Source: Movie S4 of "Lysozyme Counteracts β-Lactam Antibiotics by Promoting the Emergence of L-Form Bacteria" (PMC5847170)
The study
The authors test how antibiotics that block cell wall synthesis, and enzymes that degrade the wall, affect the shape, growth and survival of bacteria in osmoprotective (isotonic) medium, where a cell with a damaged or missing wall need not burst.

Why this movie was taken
It follows Bacillus subtilis exposed to penicillin G (blocks wall assembly) and lysozyme (cuts wall peptidoglycan) together. The strain is RM81, an ispA mutant with normal wall precursor synthesis; the paper uses ispA mutants to limit oxidative damage. Exponentially growing cells were placed in a glass-bottom dish under a thin layer of nutrient broth with magnesium, sucrose and maleic acid (NB/MSM) and 0.2% agar, at 30°C. Single panel, phase contrast, no fluorescent marker; cells look darker than the background. One image every 5 min; the clock at top right is in minutes, from 0 to 440. Scale bar 5 µm. The exact drug doses for this movie are not stated in its legend.

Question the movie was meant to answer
What happens over time to the shape, number and appearance of the cells when both agents are present?

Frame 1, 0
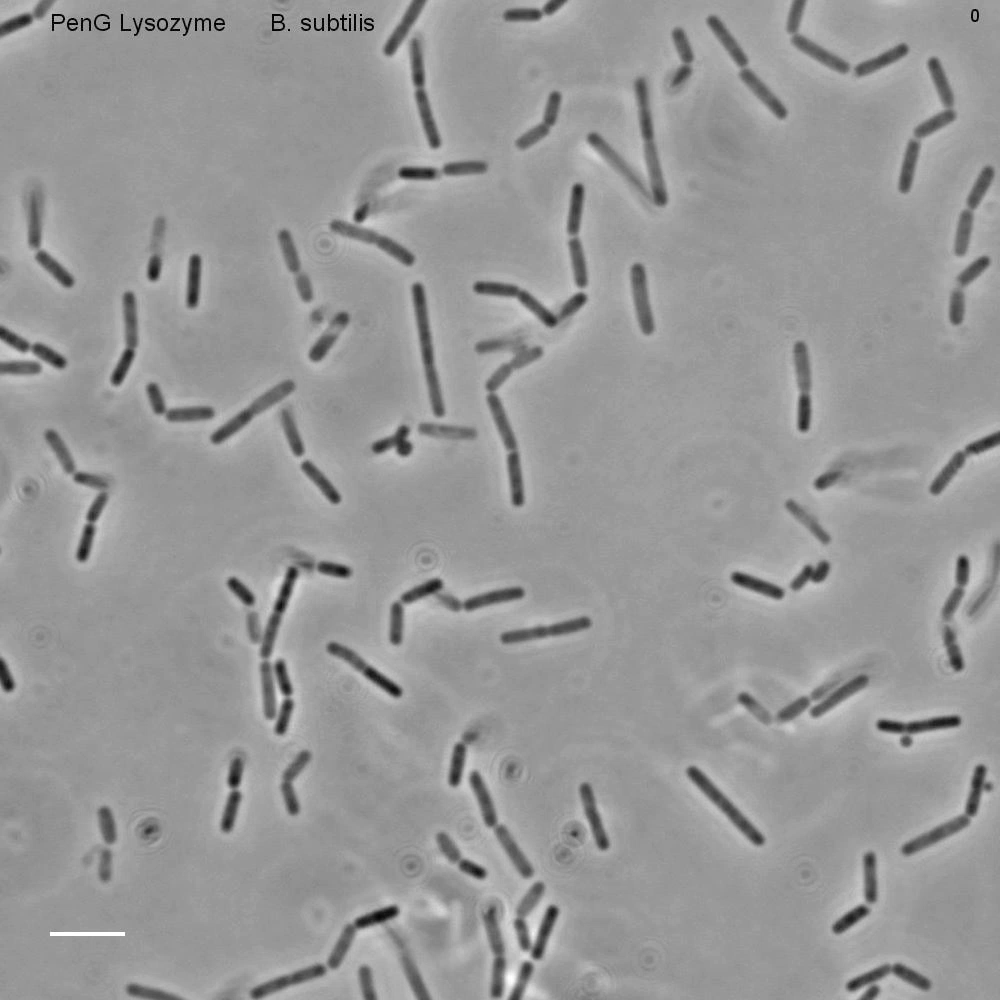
These *Bacillus subtilis* cells still carry the wall that makes them rods: a thick peptidoglycan layer that holds turgor and fixes cell width. Elongation and division complexes insert new strands while autolysins cut old ones so the cylinder can lengthen. Penicillin G blocks the penicillin-binding proteins that cross-link new strands, and lysozyme cuts the glycan backbone of wall already made, so the pair attacks both synthesis and the existing layer. In ordinary medium that usually ends in lysis; here sucrose lowers the osmotic difference across the membrane, and the experiment asks whether cells that lose their wall can survive, and perhaps grow, without it.

At clock 0 nearly all cells are straight, uniform-width rods, many joined end to end in pairs or short bent chains, as expected of exponentially growing cells whose daughters separate late. Most are dark in phase contrast, so they retain dense cytoplasm. Paler rods may have lost some content, though tilt out of focus could explain the blurred ones. A few cells already depart from the rod: one near the centre is a three-lobed cluster, and small round bodies lie beside other rods. These are probably protoplasts escaping through early wall breaches, but one frame cannot show that process.

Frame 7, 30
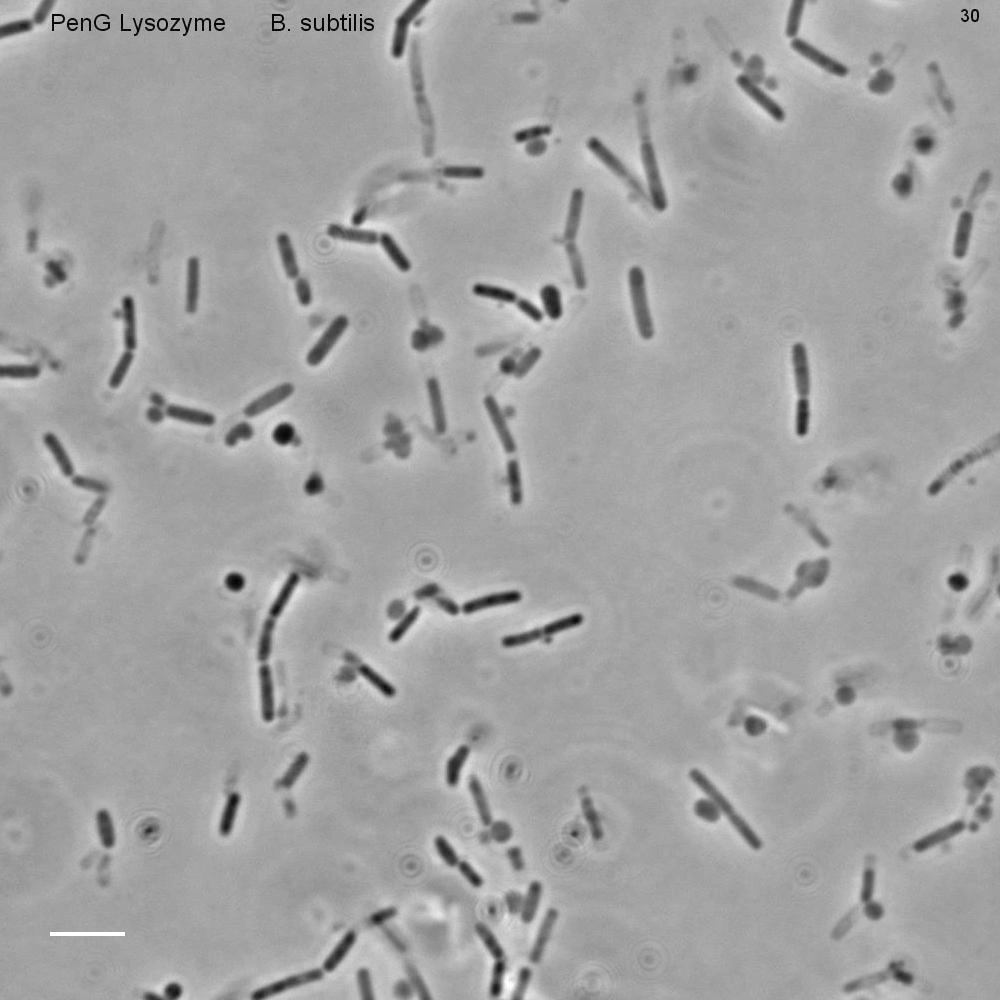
The cells are losing their walls one by one. Lysozyme probably opens a local gap, while penicillin G hinders cross-linked repair; remaining turgor then pushes the membrane-bound cytoplasm out as a protoplast. In the long central chain, a small side bud appears by clock 10, enlarges by 15, and by 25–30 much of the cytoplasm has moved into a lobed body, leaving a pale sleeve that is probably emptied wall. This supports the earlier reading of the round bodies as escaping protoplasts.

Without the wall's constraint, membrane tension rounds the cell: several short rods become compact spheres, at least one within a single 5-min step. Dark spheres have kept dense cytoplasm. Greyer, swollen bodies may have taken up water or leaked, and some rods fade with no protoplast visible nearby, which suggests lysis. Joined neighbours convert at different times, so each cell breaches independently, and many rods remain intact. Round bodies are multiplying through escape and fragmentation, which is not yet evidence of wall-free growth.

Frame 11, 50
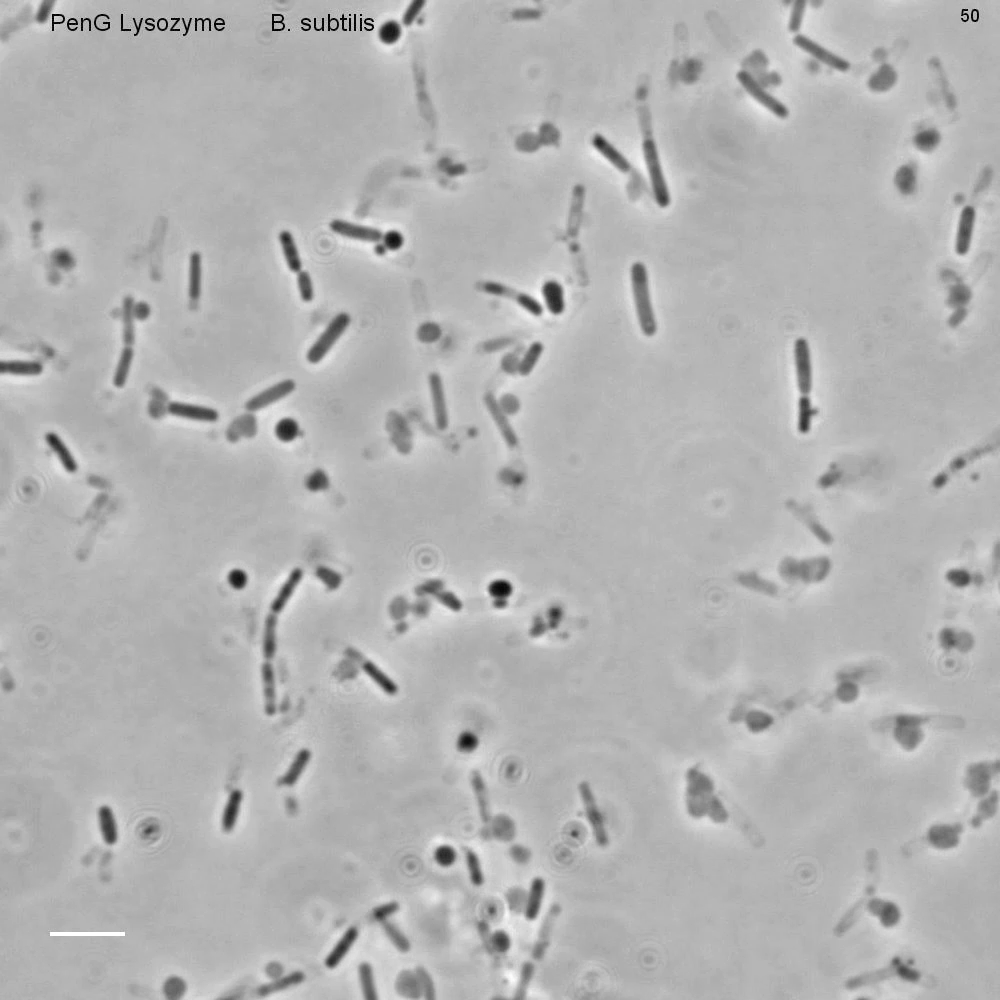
Wall loss continues cell by cell, and the escape itself is quick once a breach opens. One member of a joined pair turns into a dark sphere with a small satellite between clock 30 and 35, while its sister stays a rod; a rod near the centre does the same between 45 and 50. Such spheres look roughly large enough to hold the rod's cytoplasm, so this is repackaging rather than growth. A sphere needs less membrane than a rod of equal volume, and the satellites may carry off that surplus, or come from a separate septated compartment.

Other cells escape more raggedly: the long rod with a side bud empties into a lobed grey cluster by 40, leaving a pale sleeve, and another pair breaks into small bodies. Several dark bodies have turned greyer, probably through water uptake or leakage, yet two isolated dark spheres hold their size and density throughout, so sucrose can keep protoplasts intact. Neither visibly grows, and many rods remain.

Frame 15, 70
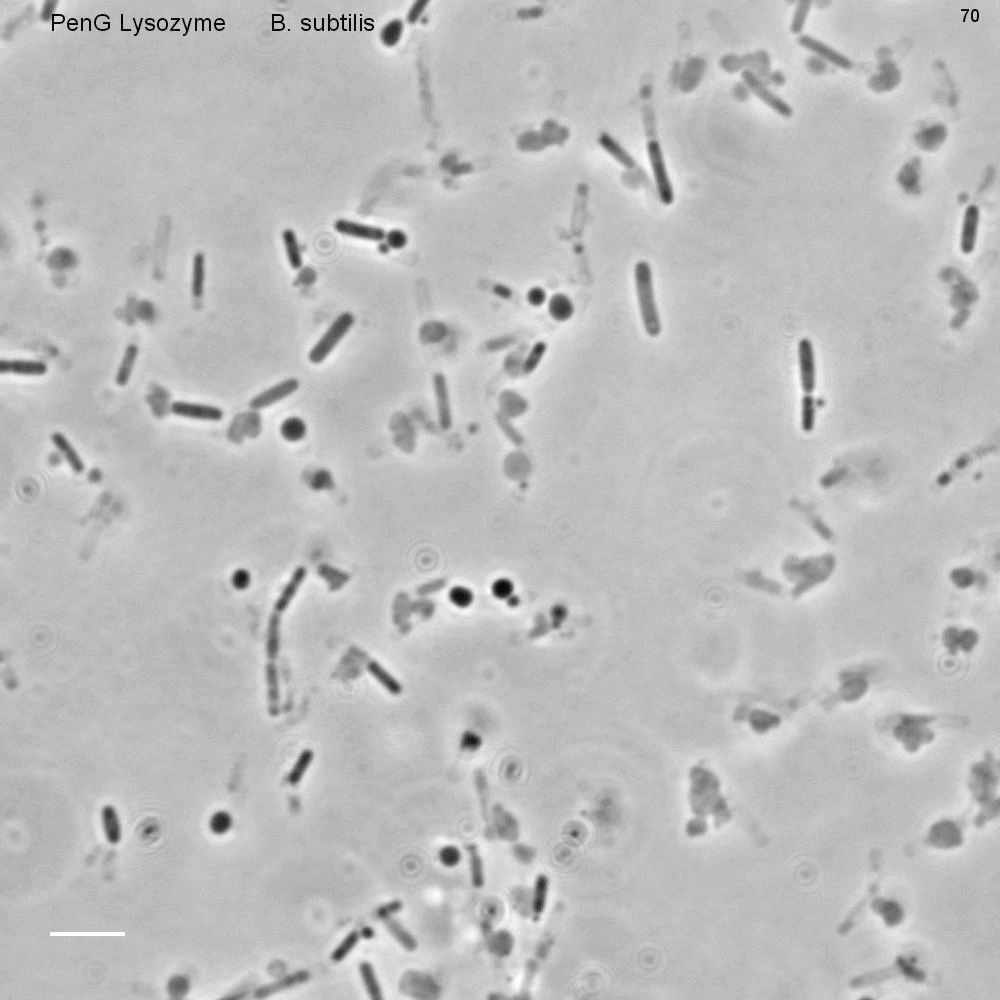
The cells now show two kinds of wall-free body. Some escape compactly: a rod bulges at mid-length by clock 60 and is a dark sphere by 65, as if its wall yielded locally before the membrane rounded up. Two other short rods become dark bodies within single 5-min steps, and a dark oval protoplast relaxes to a sphere by 70, as expected once wall no longer constrains it. Another rod disperses into a faint cloud by 60, so lysis still competes with escape.

The grey bodies behave differently. Several spread, become angular and gain lobes, while most isolated dark spheres barely change size. Cytoplasm leaving neighbouring rods could explain some added lobes, but others have no obvious remaining donor. Their pallor may therefore reflect thin, flattened cells as well as the water uptake or leakage I suggested earlier. Excess membrane can deform into lobes, so this is possibly early L-form growth; continued enlargement would be the test.

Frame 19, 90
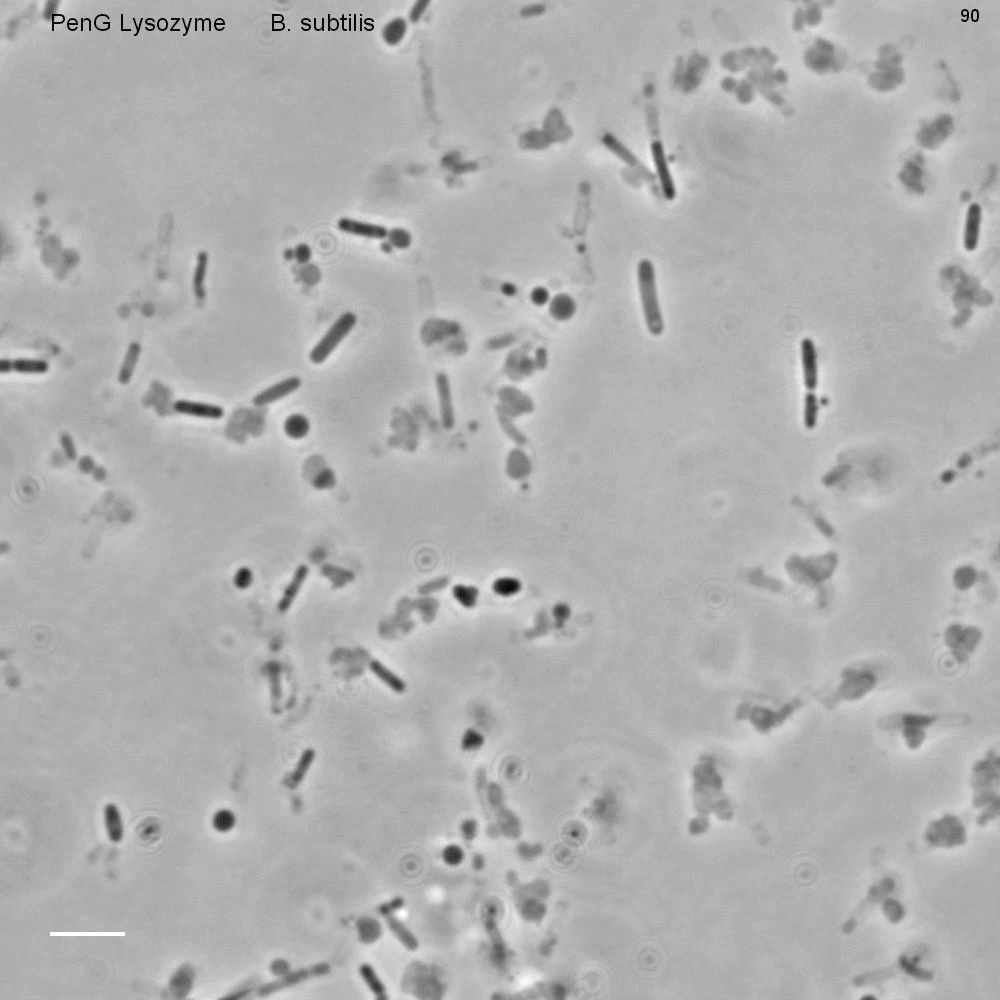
Some dense protoplasts are now leaving the spherical shape too, so the split between inert dark spheres and spreading grey bodies weakens. In the central pair, one body becomes lobed by clock 80 and stays lobed. Its partner looks oval at 75, round at 80 and elongated again by 85–90, so tumbling or the nearby satellite may contribute. A sphere has the least surface for its volume, so persistent lobes mean excess membrane. In known L-forms, surplus membrane synthesis drives such shapes and eventually scission; water loss could also produce them. Other dark spheres stay round, some turning greyer.

Several grey bodies become more lobed and spread without an obvious intact donor rod, supporting early L-form growth, though flattening remains possible. New escapes still add bodies: a rod becomes a dark sphere with satellites between 85 and 90, and another near a grey cluster gives way to more lobes. The bent chain's middle cell empties by 80, leaving little behind, probably by lysis.

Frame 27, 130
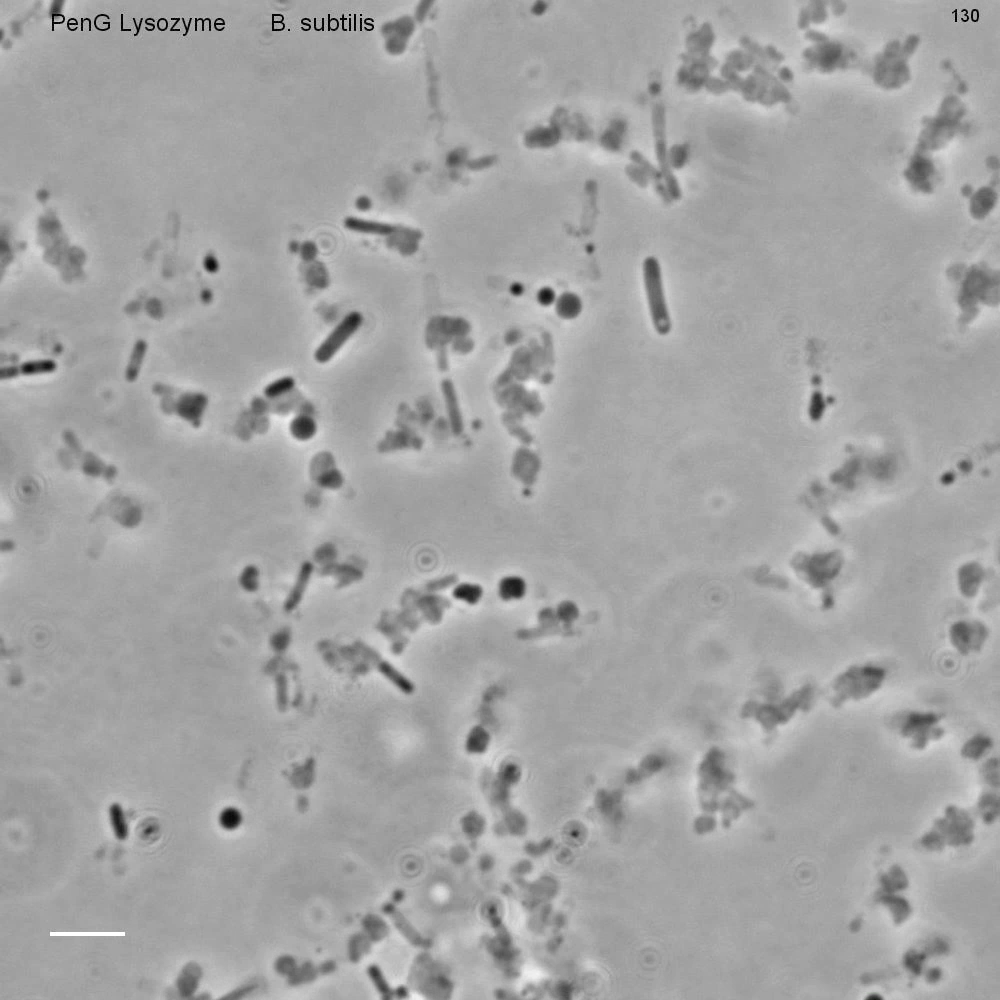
Several wall-free cells now appear to be growing. The pale lobed clusters, including the large one at the upper edge and the one beside the row of three dark spheres, gain lobes and cover more area with few intact rods left nearby to supply cytoplasm. They do not pale as they spread, which weakens my flattening and water-uptake explanations and favours real synthesis of membrane and cytoplasm. Known L-forms proliferate this way without needing the wall pathway that penicillin blocks, though whether these lobes have separated is unresolved.

The remaining rods keep converting. A dark rod next to a grey cluster looks pinched at clock 110 and is a compact angular body by 115, then turns paler and more irregular by 130, suggesting escape leads quickly into shape change. Another rod becomes two dark bodies by 115, while one member of a joined pair empties by 105, probably by lysis. Several dark spheres stay unchanged, so surviving wall loss does not guarantee prompt growth.

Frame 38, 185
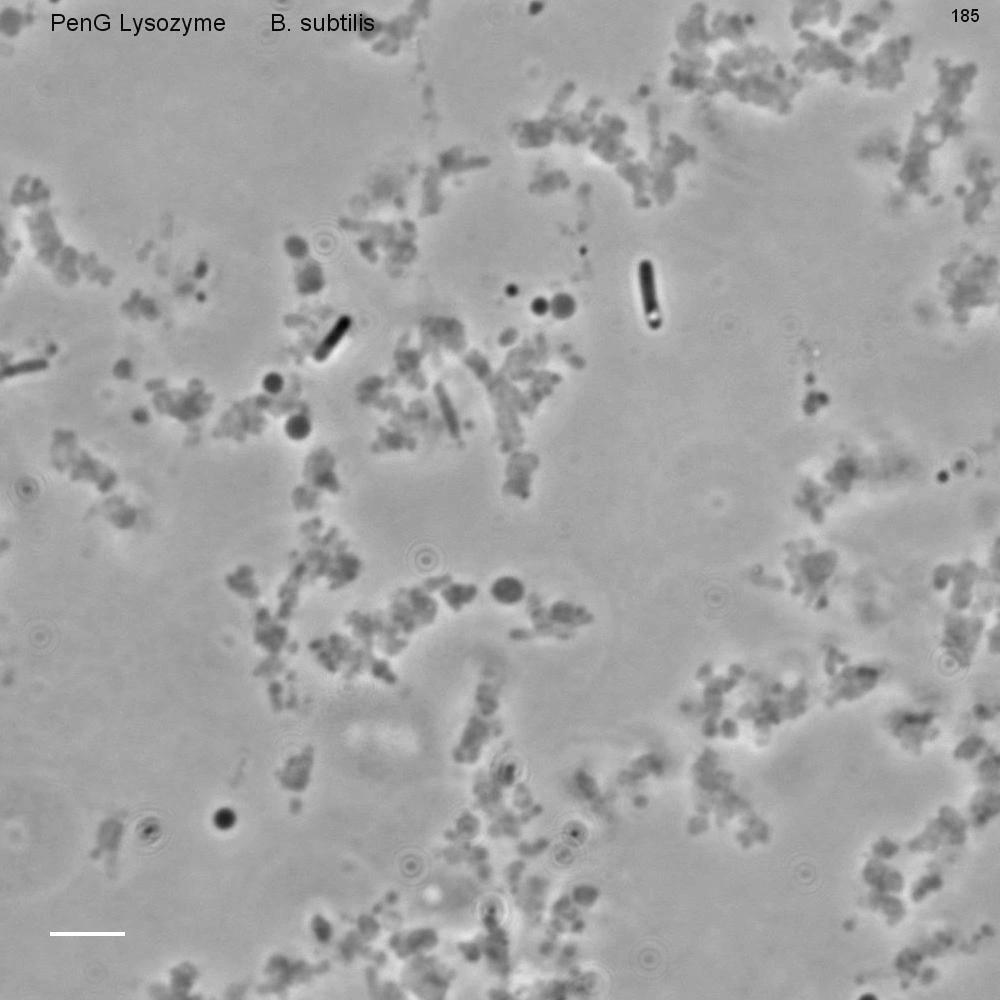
Wall-free growth now dominates. The clusters at the upper edge and beside the three dark spheres keep adding lobes and extending arms into empty medium, far from any rod that could supply cytoplasm, and they pale only modestly as they do so. This strengthens the case for L-form proliferation: membrane made in excess of volume probably drives protrusion and scission, though thin tethers between lobes would not be resolved.

Late escapes feed this population. The rod bearing a grey body has given way to lobes by clock 140, but a short dark rod takes until about 170 to become a sphere, so release can also be gradual. In the central pair, the rounder body pales and slowly enlarges, while its partner becomes greyer and angular.

Two persistent rods some 20 µm apart respond differently: both darken abruptly in the same 5-min step, between 145 and 150. In the isolated rod the dark cytoplasm shortens from about 5.9 to 3.9 µm beside a bright gap near one pole, as in plasmolysis; the other narrows slightly. Loss of turgor and condensation fit both, and the shared timing hints at a common trigger, although nearby L-forms do not darken. Neither rod resumes growth. Several small dark spheres remain inert.

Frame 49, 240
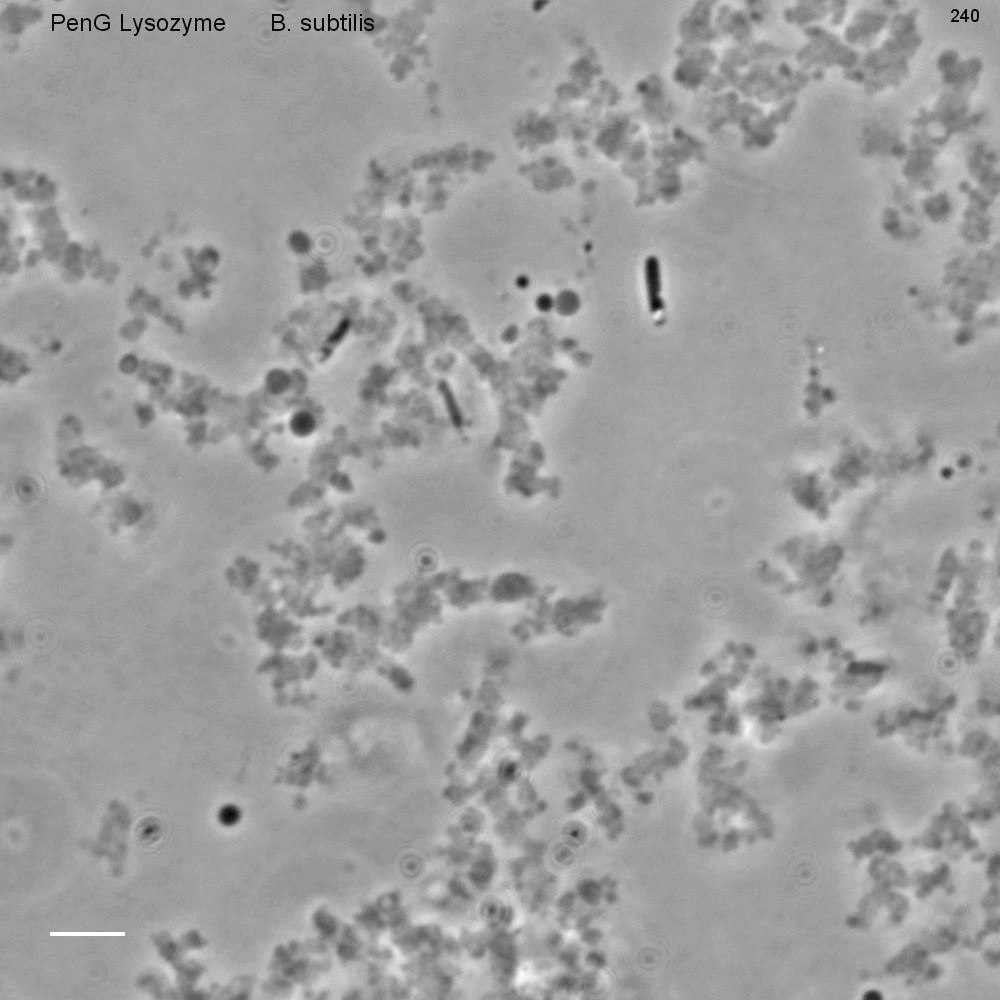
Wall-free proliferation is now filling the medium: the L-form clusters extend lobes until neighbouring groups meet, and those at the upper and lower edges become nearly continuous. Penicillin and lysozyme have therefore not stopped biomass growth, consistent with division by membrane deformation and scission rather than a wall-building septum, though individual separations remain unresolved.

Some compact protoplasts join late. One of two neighbouring dark spheres enlarges and pales by about clock 210, while the other stays round and dense; so sudden a change fits water uptake as well as growth. Another large sphere stretches into an oval by 240, gaining about a third in projected area at nearly constant width, which looks like steady growth after a delay. A few small dark bodies become a lobed cluster. Several isolated spheres remain inert.

The persistent rods do not grow. The one inside the central arc darkens between 205 and 210 and shortens by about a tenth by 220, probably through loss of turgor. The isolated condensed rod keeps its length but becomes notched beside its bright polar gap, while the other condensed rod becomes uneven and broken-looking, suggesting further retraction or loss of cytoplasm rather than recovery.

